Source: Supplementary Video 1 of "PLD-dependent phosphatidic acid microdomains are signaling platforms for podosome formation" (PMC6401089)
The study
The authors use drugs, fluorescent sensors and live microscopy to ask whether phospholipase D (PLD) and its lipid product phosphatidic acid (PA) have a role in podosomes, the small actin-rich adhesive structures of human monocyte-derived dendritic cells.

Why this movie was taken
N-butanol competes with water in the PLD reaction, so that inactive phosphatidyl alcohols are made instead of PA. A living dendritic cell expressing LifeAct-GFP (F-actin, shown in grey; podosome cores are rich in F-actin) was filmed by confocal microscopy in a single panel. It was imaged untreated for 10 minutes (label NT), then given 25 mM n-butanol for 10 minutes, then the drug was washed out (label WO). A clock in minutes is printed at the top right. Total 24 min, stated as one frame every 6.6 s. No scale bar is visible in the frames supplied. A separate movie shows the control alcohol t-butanol. The file was identified from file order and the NT and WO labels.

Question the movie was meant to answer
How is F-actin organised in the cell before, during and after exposure to n-butanol, and does the cell's outline change?

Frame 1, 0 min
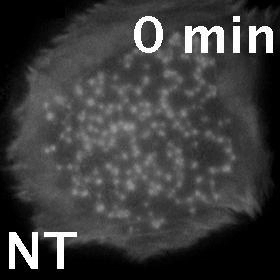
This untreated dendritic cell is well spread and rests on a large array of podosomes, the adhesions it uses to grip and probe its substrate. LifeAct-GFP marks F-actin, so each bright dot is a podosome core, which other work describes as a column of Arp2/3-branched actin held under WASP control, ringed by integrins, vinculin and talin, and tied to its neighbours by actomyosin cables. Those rings and their proteins are not labelled here.

Well over a hundred cores fill the central ventral surface, some as single dots, others merged into short chains and arcs around core-free patches, which suggests that podosomes form and dissolve locally within a linked network. Around them the cell keeps a broad, core-free lamella with more diffuse F-actin, faint bundles running along the margin and short spiky projections or retraction fibres at the edge. Actin is thus divided between two compartments, adhesive cores inside and a protrusive or contractile sheet outside.

Cores typically turn over within minutes, so the array must be continually rebuilt. n-Butanol will divert PLD from making PA, a lipid that can recruit or activate actin regulators, probably including PI4P 5-kinases. If core upkeep needs PA, the array should thin out; one still frame cannot yet show its turnover.

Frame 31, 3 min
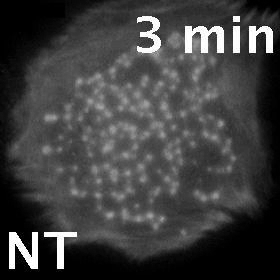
The untreated cell is rebuilding its podosome array while keeping its overall size and density, which supports the earlier expectation of steady turnover. Cores now line the array's border beneath the lamella in a more continuous arc, and a row has filled in along the opposite border. Beside the large core-free patch near one flank, several cores have disappeared, so the patch has widened. Near the centre, cores crowded into bright clumps at about 1 min, then resolved into separate dots and small rings by 3 min.

Local gains therefore roughly offset local losses. Probably Arp2/3 nucleation builds cores where WASP is active, while severing, depolymerisation and myosin tension dismantle or shift others. The clumps may reflect fusion and fission, or neighbours moving together and apart; these images cannot separate the two.

The cell outline barely changes, so remodelling proceeds without loss of spreading. Any drug effect must therefore be a net loss of cores, not mere rearrangement.

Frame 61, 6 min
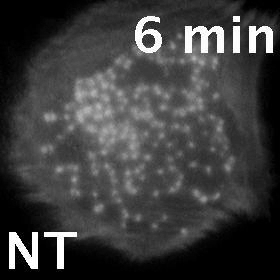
The untreated cell is shifting its podosomes into an uneven array: a dense cluster builds on one side while other parts thin. Crowding starts as a small focus soon after 3 min, extends toward the cell centre by about 4-5 min, and by 6 min is strongest against the lamella border. F-actin signal rises between the cores as well as in them, suggesting a regional burst of assembly, although cores drawing together or a ventral surface moving into focus could add to it.

Near the cluster, the core-free patch under the lamella widens sideways as cores vanish, and the row along the opposite border thins to scattered dots. The large flank patch, by contrast, regains a few single cores.

Neighbouring podosomes thus seem to change together, probably through shared actomyosin tension or local nucleation signals. The outline stays steady. Because baseline density swings regionally, the earlier claim that a drug effect must be net core loss was too narrow: altered turnover or coordination would count too.

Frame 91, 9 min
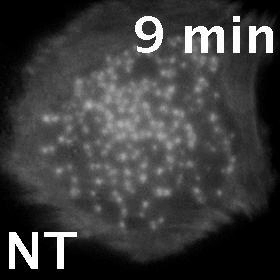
The untreated cell's dense podosome region does not persist: it peaks, then dissolves at its origin while crowding passes inward. F-actin signal at the lamella border is strongest at about 7 min. By 8 min the crowded zone extends toward the cell centre, and by 9 min the original site has thinned to separate cores around a new sparse pocket, while the central array is denser. Meanwhile cores appear within the core-free patch under the lamella, shrinking it to a small hole.

This sequence resembles a travelling wave of assembly followed by local disassembly, as reported in podosome clusters in other work. Probably nucleation spreads between neighbours while older cores lose actin through severing or exhausted activators; cores sliding inward under myosin tension could contribute. A local change in focus is less able to explain cores appearing and vanishing at separate sites.

The outline hardly changes. The pre-drug baseline is therefore a full, mobile array in a well-spread cell, so regional thinning alone would not indicate PA loss.

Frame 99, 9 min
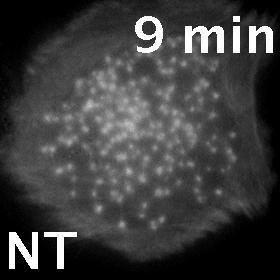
Within less than a minute, the untreated cell renews parts of its podosome array while many individual cores persist. Isolated cores along the outer flank stay in place throughout, so their actin survives longer than this interval. The small ring of cores beside the crowded centre loses its open middle as F-actin dots occupy it. Central F-actin becomes concentrated into a tighter bright cluster, and cores near the lamella border brighten again. The recent inward wave is therefore not a simple one-way sweep: a thinned region can soon rebuild.

At the opposite edge, a short chain loses most of its cores, leaving its end core behind. Neighbours can thus have different fates, probably because local nucleation and disassembly differ even where actomyosin cables link them. The brighter centre could combine new polymerisation with cores drawing together.

The lamella and outline remain steady, so this local turnover proceeds in a fully spread, untreated cell that keeps a dense array.

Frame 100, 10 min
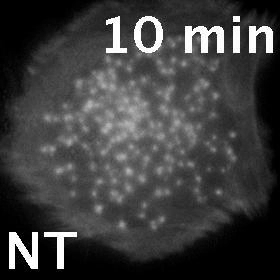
The untreated cell holds its podosome array almost unchanged over this brief step. Nearly every isolated core along the flanks and in the sparser half keeps its position and rough brightness, and the small core-free hole under the lamella stays open. Only one frame, about 6-7 s, separates the two views, shorter than the minutes-scale turnover seen earlier. Core actin can still be exchanging: in other work, continuous turnover of the actin core is described in podosomes that persist (PMC5062568), which LifeAct-GFP at steady brightness would not reveal.

In the crowded centre, individual cores blur slightly into their surroundings, but this is no larger than frame-to-frame flicker and could be a small focus shift, so I would not call it disassembly. The lamella and outline are also steady, so the untreated cell keeps a dense array and full spreading.

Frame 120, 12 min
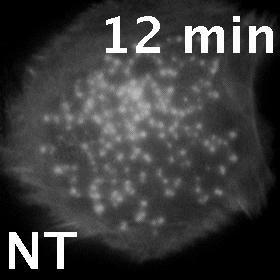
The untreated cell keeps redistributing its podosomes without losing the array. Actin crowding swings back toward the lamella: soon after 10 min the crowded zone's inner edge brightens and a sparse pocket opens beside it. By 11-12 min that edge breaks into separate cores while a bright focus builds just below the small core-free hole, which stays open. The earlier inward movement is thus reversible, more like shifting local bursts than a wave with a fixed direction.

Elsewhere, a cluster of cores on one flank dissolves within about a minute, opening a core-free gap, while its outermost neighbours survive. Cores on the opposite flank bunch together, and others toward the far border gather into arcs. Local nucleation, disassembly and actomyosin pulling probably all contribute, but LifeAct cannot separate them.

The array remains extensive and the outline steady, so nothing here yet suggests an n-butanol response.

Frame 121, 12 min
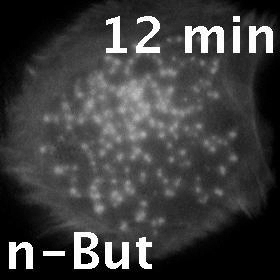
The podosome array is still intact as the label switches to n-butanol. The same cores persist at similar brightness in the crowded centre, along the flanks and in the arcs near the far border, and the small core-free hole stays open. The lamella keeps its spread, and the slight softening along its margin is no larger than flicker.

This unchanged array is the reference point for the drug response. The clock still reads 12 min, so probably only seconds separate the two frames, and the label alone cannot show when the alcohol reached the cell. n-Butanol should cross membranes quickly, but it diverts only new PLD product. PA already in the membrane must be used up, for example by lipid phosphatases, and existing core actin must then turn over, so some lag would be expected. The absence of an immediate collapse therefore neither supports nor weakens a role for PA.

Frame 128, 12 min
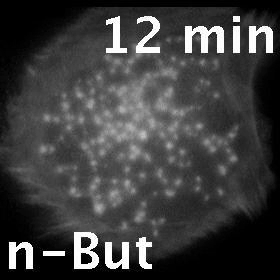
Under the n-butanol label, the cell is still redistributing its podosomes rather than losing the array. The F-actin focus below the small core-free hole disperses gradually over less than a minute, and the sparse pocket beside it opens further, bordered by a curved band of cores. Deeper in the cell centre, cores crowd together and one brightens strongly. Actin crowding thus moves inward again, as it did before the drug, probably through local disassembly in one zone and fresh nucleation or clustering in the next.

The flanks are also mixed. One outer core fades while its neighbour gains a bright partner, and several cores near the concave margin weaken. Most others persist.

New and brightening cores show that assembly has not stopped. Either PA has not yet fallen enough, or this assembly does not depend immediately on new PA. The focus loss alone cannot be credited to n-butanol, since similar foci dissolved in the untreated cell. The lamella and outline hold steady.

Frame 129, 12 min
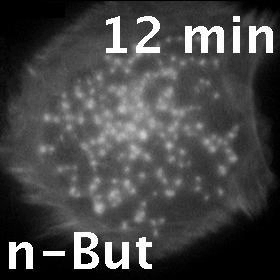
The cell keeps its podosome array essentially unchanged over this brief step under the n-butanol label. The same cores persist in the crowded centre, along the concave flank and in the small isolated pairs near the opposite border, with no gain or loss beyond flicker. The sparse pocket and its curved band of cores also hold their shape.

F-actin signal does step up by roughly a tenth, in the lamella, the cores and the spaces between them alike, so edge bundles and cores look crisper. So even a rise within a single frame points to a change of focus or illumination rather than new polymerisation or bundling, and the edge itself has not moved.

The clock still reads 12 min, and one frame, about 6-7 s, is short compared with core turnover. Stable cores therefore say little about PA: existing actin could outlast a fall in PA synthesis, and neither PA nor actin exchange is reported here. Full spreading shows that the alcohol, if it has arrived, has not caused immediate collapse or detachment.

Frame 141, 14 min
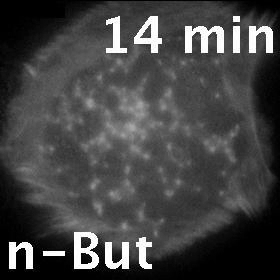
The cell now begins losing podosomes across its whole array, the first net loss beyond its baseline turnover. The array holds early in the interval, then from about mid-13 min cores dim and shrink on both flanks, in the centre and toward the far border, with few new ones replacing them. About a third of the resolvable cores go, and total core signal falls by nearly half. The curved band of cores breaks up, so the sparse pocket joins the core-free hole beneath the lamella. Cores mostly fade in place, which favours actin disassembly over sliding together.

The lamella and edge bundles meanwhile gain about a tenth in F-actin signal and the outline holds, so bleaching explains this poorly. Core actin is therefore selectively vulnerable, and freed actin may feed the lamella, although a focus shift could add to its gain. Probably falling PA weakens PIP2 production and WASP–Arp2/3 nucleation while severing continues; the lag of a minute or so fits that. LifeAct reports neither PA nor nucleation, and an alcohol effect outside PLD remains possible, since in other cells 1-butanol blocks calcium channels that t-butanol spares (PMC4183593).

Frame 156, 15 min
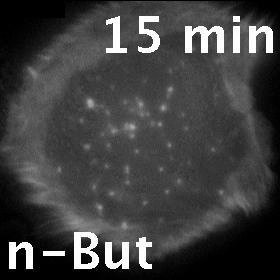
The podosome array now collapses: about half of the cores still present disassemble within about a minute, leaving some forty small, isolated dots across a nearly empty ventral surface, about a third of the number before the loss began. Loss is steepest during the first 40 s or so, then slows. The rows beneath the lamella and the cluster beside the concave margin largely vanish, while the crowded centre breaks into discrete cores. F-actin between cores fades too, so the surrounding actin network is probably dismantled as well, although out-of-focus core signal could contribute to that haze.

Survivors stay where they were and look sharp, which argues against defocus or cores being swept together. Some, especially in and beside the centre, stay bright, perhaps because they hold more actin or retain local nucleation. With almost no new cores appearing, disassembly probably continues while PA-dependent renewal fails.

The lamella brightens further as the cores go, most of all beside the concave margin, and now stands out as a distinct rim around the emptied interior. F-actin thus shifts in balance from cores to periphery, perhaps through shared actin or Arp2/3. The cell stays spread with little outline change. Other adhesions, not labelled here, probably hold it.

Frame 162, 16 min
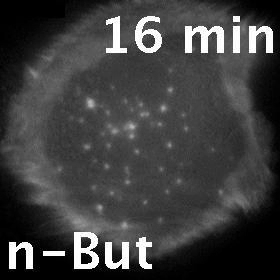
The podosome collapse stops and the first signs of core regrowth appear, while the label still reads n-butanol. The forty or so remaining cores nearly all hold position for about half a minute. Losses are small and local: the upper part of the crowded centre dims, the short tail of F-actin beside one of its outer cores disappears, and an isolated core toward the concave margin fades. As many cores brighten gradually, including several in and beside the centre, where total core signal rises by about a tenth, and one between the centre and the concave margin. Opposite changes in different places fit local actin exchange better than a single focus shift.

My earlier statement that renewal fails was therefore too strong: some core assembly continues. Residual PA, PA from other pathways such as diacylglycerol kinases, or PA-independent WASP activation could sustain it, or the cell may be adapting to the alcohol.

The lamella keeps its F-actin and the outline holds, so losing most podosomes still has not caused the cell to retract.

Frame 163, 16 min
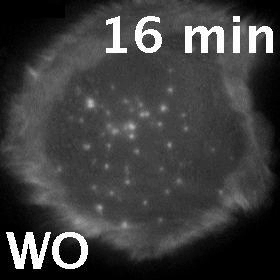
The cell enters washout with its podosome array still depleted: the same few dozen cores, including the bright outer one and the remnant of the crowded centre, keep their positions and rough brightness. The lamella holds its F-actin and the outline is unchanged. Small differences in the faintest cores are no larger than flicker, so neither recovery nor further loss can be claimed.

This is the reference point for testing reversibility. The clock still reads 16 min, so probably only seconds have passed, and the label cannot show when the alcohol left the cell. As butanol clears, PLD should again use water and make PA, but phosphatidylbutanol is known to be metabolically stable and may linger. PA must then accumulate and nucleation resume before new cores appear, so some lag is expected.

By the printed clock, n-butanol exposure lasted about 4 min rather than the stated 10, and this was enough for the collapse.

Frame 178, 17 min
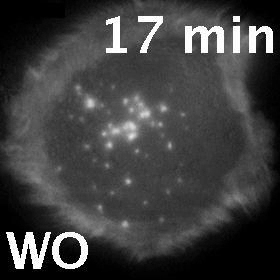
The cell now clearly rebuilds podosomes during washout, mainly around the surviving cores in its centre. Those cores brighten steadily, and faint neighbours grow until they form two compact clusters, raising central core signal by roughly two-thirds. The upper part of the centre, which had dimmed under n-butanol, regains several cores, and the bright outer core gains a distinct companion toward the lamella. A single isolated core in the sparse half also strengthens in place.

Existing cores stay in place as neighbours strengthen, so this is mainly new F-actin assembly rather than cores gathering together. In other work, dendritic cells washed free of nocodazole likewise rebuild a cluster from a few central podosomes (PMC5062568). Renewed PLD activity probably restores PA and WASP–Arp2/3 nucleation, most effectively where cores, and perhaps their unlabelled adhesion rings, remain as seeds.

Recovery is not yet global: isolated cores toward the concave margin and several in the sparse half keep fading or vanish, and most of the ventral surface stays empty. Opposite changes in different places argue against a simple focus shift, but limited actin or activators could be drawn to the centre. The cell stays spread, though its concave margin draws in slightly and its F-actin band brightens.

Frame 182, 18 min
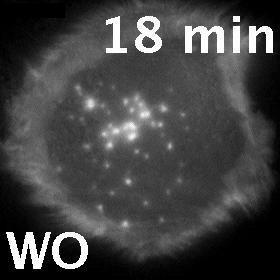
The cell's central podosomes keep strengthening slowly during this short step, while the array as a whole stays sparse. The lower of the two central clusters gains F-actin signal in place. A faint core just beyond it, away from the lamella, becomes clearer, and so does a very faint one near the bright outer core. These are small gains. A hazy brightening of the whole field passes within a few frames at 18 min, lifting lamella and cell interior together, and its tail inflates part of them. The central gain still exceeds the slight rise left in the lamella, which fits gradual filling of existing or nascent cores.

The scattered cores in the sparse half mostly hold position, a few of the dimmest weaken slightly, and no new rows form beneath the lamella. Only about 25 s have passed, so slow recovery elsewhere is no surprise: PA, and then WASP–Arp2/3 nucleation, may still be building up. LifeAct cannot show whether PA has returned. The outline remains steady, so the renewed core assembly proceeds without respreading.

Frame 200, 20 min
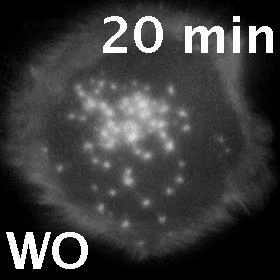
The cell now rebuilds podosomes across much of its ventral surface, so recovery is no longer confined mainly to the centre. Faint cores brighten in place from late 18 min, and the gain becomes pronounced through 19 min. The two central clusters grow until they nearly merge, while a chain of cores links the bright outer core to them. Many dots that were barely visible around the centre and in the sparse half become clear podosomes, which supports the idea that remnants seed assembly. However, a few cores also appear in empty areas, including a pair near the concave flank, so bright surviving neighbours are not essential.

Returning PA probably restores PIP2 production and WASP–Arp2/3 nucleation. Rising F-actin between central cores may be rebuilt network or out-of-focus core signal.

The lamella's F-actin signal falls by about a fifth or more as cores recover, while the core-free interior hardly changes, so overall dimming explains this poorly. Actin may be shifting from lamella to podosomes, although a small focus change could contribute. The cell stays spread, but its concave margin draws in further while the flank beside it pushes out a scalloped lamellipodium. The array remains sparser than baseline, with about half as many resolvable cores.

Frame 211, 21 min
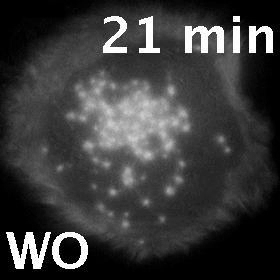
The cell fills in its central podosome field: the gaps between the two clusters and the chain beside them steadily close, leaving one broad, dense array around a shrinking core-free hole. New cores mainly join the edges of this field, toward the concave flank and beneath the lamella, while established cores keep their positions. That favours local assembly beside existing podosomes over inward gathering, probably through renewed WASP–Arp2/3 nucleation as PA returns. F-actin between cores rises until the brightest ones stand out less, consistent with closely packed young cores and rebuilt network, although out-of-focus signal may add haze.

Distant sites recover unevenly. The pair near the concave flank strengthens and a few faint dots appear in the sparse half, but one core there weakens and large areas stay empty.

The lamella and its edge bundles dim further, which again fits actin shifting to podosomes or a small focus change. The outline hardly changes, so recovery is now dense but regional.

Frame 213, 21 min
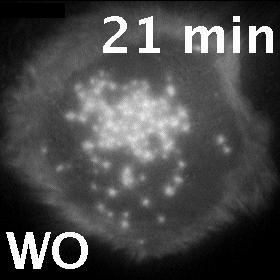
The cell holds its rebuilt podosome array essentially unchanged over what is probably only seconds. The dense central field, the core-free hole within it, the pair near the concave flank and the scattered cores in the sparse half all keep their positions, with no clear gain or loss of cores. Distant areas stay empty, so recovery remains regional, and the outline is steady.

F-actin signal rises by roughly 15-20% in the central field, the lamella and the core-free cytoplasm alike, and the space beyond the concave margin brightens too, so this is an overall intensity change rather than new polymerisation. It lifts both compartments together, unlike the earlier lamella dimming, when the core-free interior held its signal, so swings of this kind do not account for that shift from lamella to cores.

The interval is short compared with the minutes over which cores were rebuilt, so this stability does not show that recovery has ended. The persisting cores may still be exchanging actin subunits, probably supported by restored PA, though LifeAct reports neither.

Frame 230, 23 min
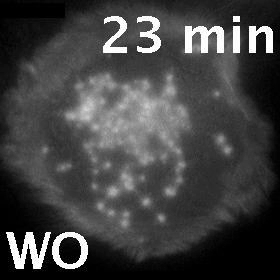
The cell's recovery now turns into redistribution: the crowded central field loses F-actin while podosomes strengthen around it. From late 21 min the centre dims steadily, its cores become harder to tell apart, and gaps reopen within it. A bright focus builds at the field's outer flank during 22 min. In the sparse half, faint cores strengthen and fill in until short chains extend from the field on both sides, and a new core grows alone beside the concave margin, well away from the already established pair.

Peripheral cores stay sharp and gain signal, and the centre loses about a quarter of its signal against a tenth in the lamella, so bleaching or a uniform focus shift cannot explain both changes, although local lifting of the ventral membrane could dim the centre. Central cores are probably disassembling as nucleation continues elsewhere, perhaps drawing on shared actin and activators. This resembles the shifting bursts before the drug, suggesting that normal turnover is returning along with core number, presumably supported by renewed PA. Large areas remain empty, so the array has not regained its original extent, and the outline hardly changes.

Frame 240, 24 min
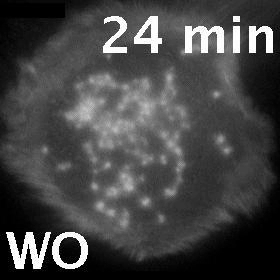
The cell keeps turning over its recovered podosome array, with the crowded centre thinning from within. F-actin falls steadily over about a minute at two sites in the central field. One becomes a small pocket ringed by cores, and the other a wider gap toward the concave flank. What remains is chains and arcs, like the untreated array. The bright focus on the outer flank persists, so disassembly is local, probably because severing outpaces WASP–Arp2/3 nucleation in older, crowded patches. Cores moving apart could contribute.

Elsewhere, the young core near the concave margin strengthens slightly and one beside the chain on that flank becomes distinct, while an isolated core in the sparse half dims. The pair near the concave flank holds.

By the end of the movie, podosome loss is partly reversed: the array again gains and loses cores locally but covers less area than baseline. The cell stayed spread throughout. This fits a need for PLD-derived PA in core upkeep, but one cell with one alcohol cannot show it. A t-butanol control would exclude only part of an alcohol effect, because butanol isomers can differ in actions that do not involve PLD (PMC4183593); inhibitors of single PLD isoforms would be a stronger test.

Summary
The dendritic cell keeps a ventral array of podosomes, F-actin-rich cores that must be constantly rebuilt, inside a broad lamella. Before treatment (0-12 min) cores appear, cluster and dissolve locally, in shifting regional bursts, while the array stays extensive. The n-butanol label appears at about 12 min. After a lag of roughly a minute, cores fade in place, and by 15 min about two-thirds are gone, while the lamella gains F-actin signal. Some forty small cores remain at 16 min; those in the centre are already brightening slightly when the washout label appears. From 17 min central cores brighten strongly and gain neighbours; by 20-21 min a dense central field has formed and the lamella has dimmed, and by 24 min the field is again breaking into chains and pockets, over less area than at baseline.

Probably PA from PLD supports PIP2 production and WASP–Arp2/3 nucleation, so that losing it lets disassembly win; PA does stimulate PIP5 kinases in other work (PMC4865508). This movie reports only F-actin and does not test that chain. The cell stays spread throughout.

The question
Before n-butanol, F-actin is concentrated in well over a hundred cores inside a more diffuse lamella (0-12 min). During exposure the cores are selectively lost (13-15 min; partial loss at 14 min), while the lamella persists and brightens. After washout the array partly rebuilds, first centrally and then more widely (17-24 min), and the lamella dims.

The cell neither collapses nor detaches. Its outline does change on one flank: the margin is already concave by 9 min, before the drug, and draws in by a few percent of the cell's width, mostly between 15 and 20 min, while the flank beside it pushes out a scalloped lamellipodium. Because it starts before the drug and continues through washout, this is not clearly drug-induced.

The movie answers the descriptive question clearly for this cell. It only partly addresses PLD's role: one cell, and about 4 min of labelled exposure rather than 10. In the paper's t-butanol movie, core signal falls by about a fifth over the same labelled period and the array does not collapse. A PLD2 inhibitor movie loses its podosomes within minutes with the cell still spread, whereas a PLD1 inhibitor movie keeps a dense array. These single cells favour a PLD effect, probably through PLD2. Two cautions remain: 1-butanol can act outside PLD where t-butanol does not (PMC4183593), and in the n-butanol movie with a PA sensor the overall sensor signal does not visibly fall as podosomes vanish.

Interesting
1. Surviving cores seed recovery. The bright outer core and central remnants persist through the collapse, then gain neighbours, the first of them before the washout label. Retained integrin rings or active WASP could mark these sites. In other work, dendritic cell clusters also reform from a few central podosomes after nocodazole washout (PMC5062568). The pattern is clear, the cause uncertain: many isolated survivors vanished, and some cores regrew without bright neighbours. Test: image LifeAct with vinculin and WASP, and laser-ablate survivors before washout.

2. Lamella and cores change in opposite directions. Lamellar F-actin signal rises by about 15-30% as cores are lost (13-16 min) and falls by a fifth or more as they return (18-20 min), while the core-free interior does not follow it. The two compartments may compete for actin or Arp2/3. Confidence is moderate, because focus and overall intensity jump at about 13, 18 and 21 min. Test: ratio LifeAct to a membrane marker at fixed settings, and repeat with Arp2/3 inhibition.

3. The recovered array is patchy: a dense field with chains and large empty areas at 24 min, against widely distributed cores at 0 and 10 min. Recovery may spread between neighbours, or may simply be unfinished. Confidence is moderate for the pattern, low for spreading. Test: film longer, measure how new-core probability depends on distance from existing cores, and add a PA sensor.

